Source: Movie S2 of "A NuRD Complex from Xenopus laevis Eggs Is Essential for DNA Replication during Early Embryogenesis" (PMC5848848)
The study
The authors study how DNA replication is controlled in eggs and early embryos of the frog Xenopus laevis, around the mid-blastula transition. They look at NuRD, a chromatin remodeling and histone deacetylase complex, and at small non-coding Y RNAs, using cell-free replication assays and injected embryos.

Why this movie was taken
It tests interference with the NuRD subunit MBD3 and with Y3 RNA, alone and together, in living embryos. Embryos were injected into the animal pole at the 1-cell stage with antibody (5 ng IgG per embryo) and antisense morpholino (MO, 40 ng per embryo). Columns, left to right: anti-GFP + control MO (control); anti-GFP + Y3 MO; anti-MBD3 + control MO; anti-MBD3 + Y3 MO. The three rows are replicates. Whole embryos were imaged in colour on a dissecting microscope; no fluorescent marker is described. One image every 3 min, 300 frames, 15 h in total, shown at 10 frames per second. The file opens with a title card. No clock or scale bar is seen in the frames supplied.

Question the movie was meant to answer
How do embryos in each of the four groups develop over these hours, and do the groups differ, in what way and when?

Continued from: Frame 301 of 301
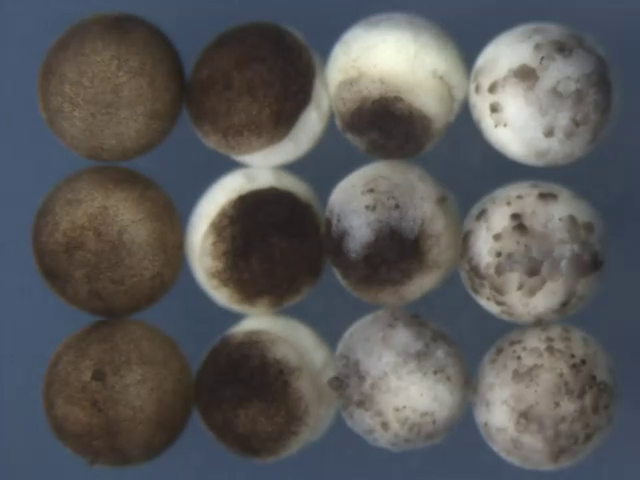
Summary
The early *Xenopus* embryo divides its egg cytoplasm using maternal stores; from other work, cycles slow and zygotic transcription rises at the MBT, before gastrulation. Times count from the first embryo image. At 0 h all groups have about four cells, and all then keep cleaving, controls about every 28 min, which puts their twelfth cleavage near 4.7 h. By 3.8 h the double-treated embryos visibly lag. By 5.7 h all three have coarser animal caps, as does one anti-MBD3 embryo, while Y3 MO caps match controls. The double-treated caps open at about 6.9–7.3 h; they become heaps of loose pale cells by 9 h and lose their organised surface by about 10.3 h. The coarse anti-MBD3 embryo shrinks abruptly at 10.5 h and opens at about 11.3 h. A second shrinks at about 12.7 h and opens at about 13.9 h; the third stays unruptured, with a shrunken cap that also rolls to one side. Two Y3 MO caps retreat from about 12 h and the third from about 13.6 h, clearly in all by 14 h. Controls stay intact and broadly pigmented to 15 h. Failing adhesion, cell death and surface tension probably combine in the collapse.

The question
The movie answers clearly that the groups differ, and when, but only partly why. Controls develop without visible failure; in the companion movie, uninjected and control-serum embryos also stay intact, while antibodies to HDACm and RBBP4/p48 give coarse caps and rupture, so injection alone is an unlikely cause. Y3 MO embryos cleave like controls (frame 116), then show retreating caps (frames 249–301), probably failed or delayed gastrulation; published Y RNA knockdown is reported to kill right after the MBT (PMC4726728), so the effect here is later or milder. Anti-MBD3 embryos vary: one lags early, two rupture late (frames 211–301) and one retreats. Double-treated embryos all lag from frames 78–116 and disintegrate from frames 139–207. The combination is therefore worse and earlier than either treatment alone, consistent with partly separate roles. Three embryos per group cannot separate additive from synergistic effects. DNA replication, apoptosis, antibody specificity and MO specificity are not shown. Disintegration need not mean apoptosis: Geminin-depleted embryos disintegrate during gastrulation, yet cells checked at its onset were not apoptotic (PMC3360639).

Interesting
1. Two anti-MBD3 embryos shrink by about 4–5% in radius within 3–6 min (frames 211 and 256), roughly an hour before an open hole, and do not rebound. Loss of blastocoel fluid fits best; actomyosin shortening may drive it. I am fairly sure of the sequence, unsure of the cause. Live myosin and membrane reporters, a blastocoel dye and a ROCK inhibitor would test it.

2. Coarse caps do not set the time of rupture. The coarse anti-MBD3 embryo resembles the bottom double-treated one at frame 116, yet opens over 4 h later, although a few pale cell-like bodies appear at its edge at about 7.5 h. Y3 loss may hasten failure after the MBT, but this rests on one embryo. Titrating both reagents, counting nuclei and measuring EdU uptake and active caspase-3 in the same embryos would help.

3. Pigmented caps retreat from pale rings in Y3 MO and anti-MBD3 embryos without rupture (frames 249–301). This may mean reversed or failed epiboly, though rolling contributes, clearly so in the top anti-MBD3 embryo. I am moderately sure the retreat is real. Side and vegetal imaging with lineage tracers and *brachyury* staining, plus Y3 RNA rescue, would test it.

